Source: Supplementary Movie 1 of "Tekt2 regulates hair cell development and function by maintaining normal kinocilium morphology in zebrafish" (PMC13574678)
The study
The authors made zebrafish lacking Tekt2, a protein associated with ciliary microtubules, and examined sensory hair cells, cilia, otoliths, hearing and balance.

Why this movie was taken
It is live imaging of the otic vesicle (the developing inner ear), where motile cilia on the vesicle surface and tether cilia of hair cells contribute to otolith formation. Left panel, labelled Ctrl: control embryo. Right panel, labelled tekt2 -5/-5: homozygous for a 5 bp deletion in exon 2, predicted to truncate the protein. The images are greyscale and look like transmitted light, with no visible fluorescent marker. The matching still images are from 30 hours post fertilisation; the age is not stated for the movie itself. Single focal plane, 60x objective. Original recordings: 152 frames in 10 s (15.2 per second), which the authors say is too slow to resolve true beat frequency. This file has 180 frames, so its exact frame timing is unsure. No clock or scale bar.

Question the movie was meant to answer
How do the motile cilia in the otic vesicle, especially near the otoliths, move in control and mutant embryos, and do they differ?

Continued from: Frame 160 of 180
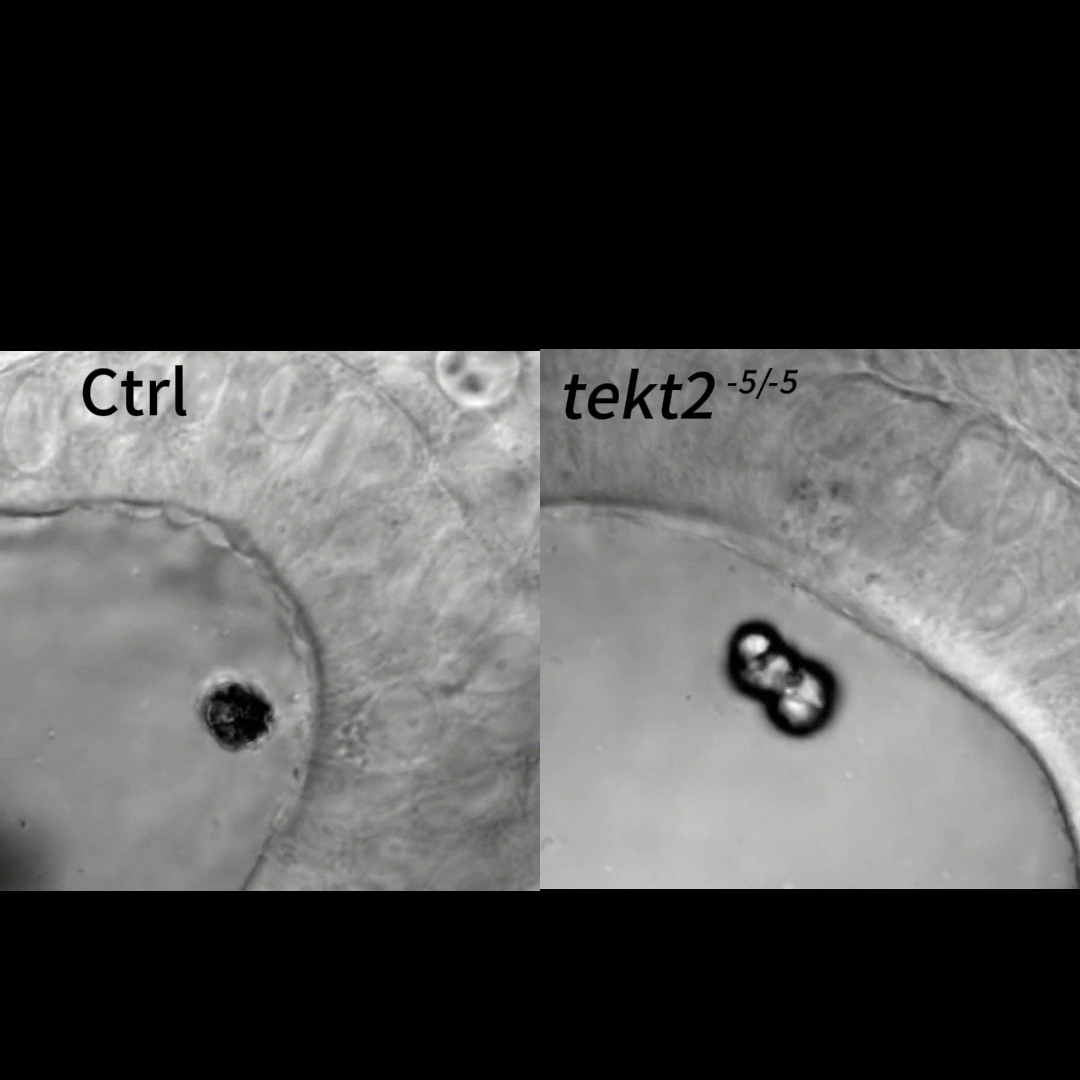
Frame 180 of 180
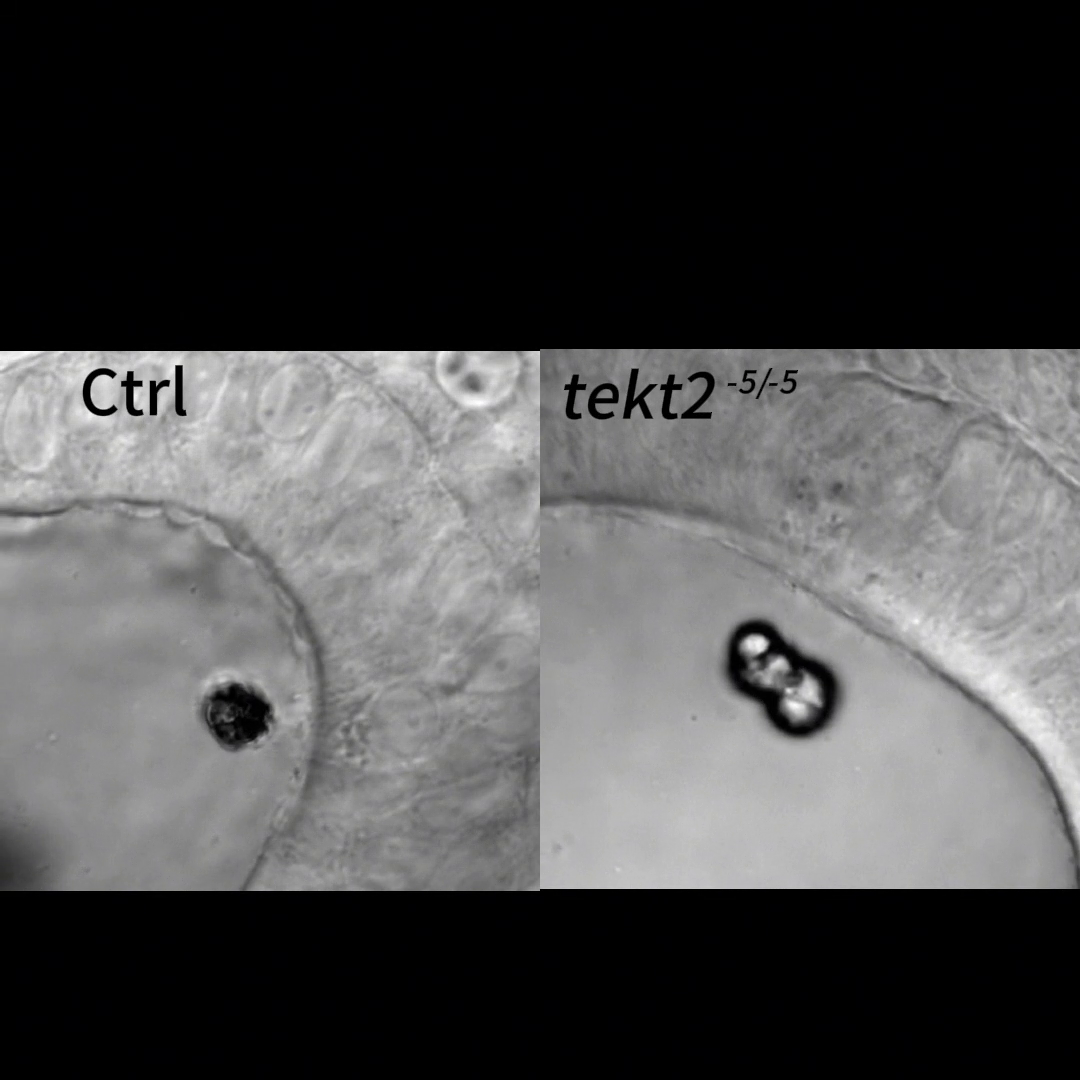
The control fluid gives its best hint of local transport beside the probable cilium. From about frame 163, a blurred dark particle enters the gap by the otolith's underside, passes through the site where the line appears, and travels between otolith and epithelium until it fades near 180. It covers about half the otolith's width, mostly in one direction, the same one in which the line shifts. Diffusion would typically move the movie's particles only about a third as far in that time, so a pushing cilium is likely, though one particle is not proof. The line itself is visible again at 173–174 and 179.

In the mutant, the short wall projection beside the larger lobe is tilted and distinct at frame 180. The particle between the upper lobe and the wall is still there, having wandered without net transport.

Neither otolith rocks. Each ear ends with a likely moving cilium, clear and recurrent in the control, short and uncertain in the mutant. That is not a measured difference: one embryo each, one plane and slow sampling cannot show whether Tekt2 loss alters beating.

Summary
In the zebrafish otic vesicle, otolith precursors bind the kinocilia of tether cells, which are immotile, while a few motile cilia sit mainly near the forming otoliths (PMC3555896). Both otolith masses stayed fixed throughout: one compact body in the control, a two-lobed mass in the mutant. About every fifth frame repeats the one before, leaving roughly 144 distinct images, or about 9.5 seconds if they came at the original rate. The small regular steps of the mutant's edges are compression refreshes.

Beside the control otolith, a thin dark line came and went in the gap between its underside and the epithelium, from frame 9 to 179. It returned about every six frames and often shifted toward the otolith in the next image. This is probably a motile cilium sampled too slowly. On the mutant wall beside the larger lobe, a much shorter projection appeared, faded and changed angle (frames 20, 41, 118–119, 180), probably also a moving cilium.

Small particles wandered in both fluids. Their average squared displacement grew in proportion to time, as in diffusion, with no shared current. One exception is a blurred control particle that moved past the cilium site, mostly one way, at frames 163–180.

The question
The movie supports ciliary movement beside the otolith in the control and suggests it in the mutant. The control evidence is good: the line recurs in one place (for example frames 14, 40, 92, 120, 134 and 179), repeats a similar shift, and similar flicker is missing from the control wall and lumen sites checked. In the mutant, movement at one point on the wall stands out from its neighbours, but the structure is near the resolution limit and has no clear rhythm. So Tekt2 loss has probably not abolished all ciliary movement here.

Whether beating differs is not settled. The control's rhythm is aliased (about 3 per second at the original rate) and is not the beat frequency. Stroke length cannot be compared because the cilia may lie at different angles and depths. One embryo of each genotype is shown.

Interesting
1. A blurred particle moved about half an otolith's width through the control's cilium site at frames 163–180, roughly three times the distance typical of diffusion here. The cilium may drive a short-range flow. Confidence is moderate to low, from one particle. High-speed tracking of injected beads in both genotypes would test it.

2. The mutant otolith has two lobes with several bright centres (frames 13–180), which could mean that separate seeds fused or that one mass grew unevenly. I am confident of the shape, but not of its cause or link to Tekt2. Time-lapse from the first seeding, with many siblings and wild-type rescue, would test this.

3. Granules cluster in the tissue outside the lumen near the otolith in both embryos and rearrange within seconds, faster than the surrounding tissue changes. They could be secretory vesicles supplying otolith matrix, or lysosomes. I am confident that they move; their identity is a guess. Labelled otolith-matrix proteins and lysosome dyes would distinguish these.

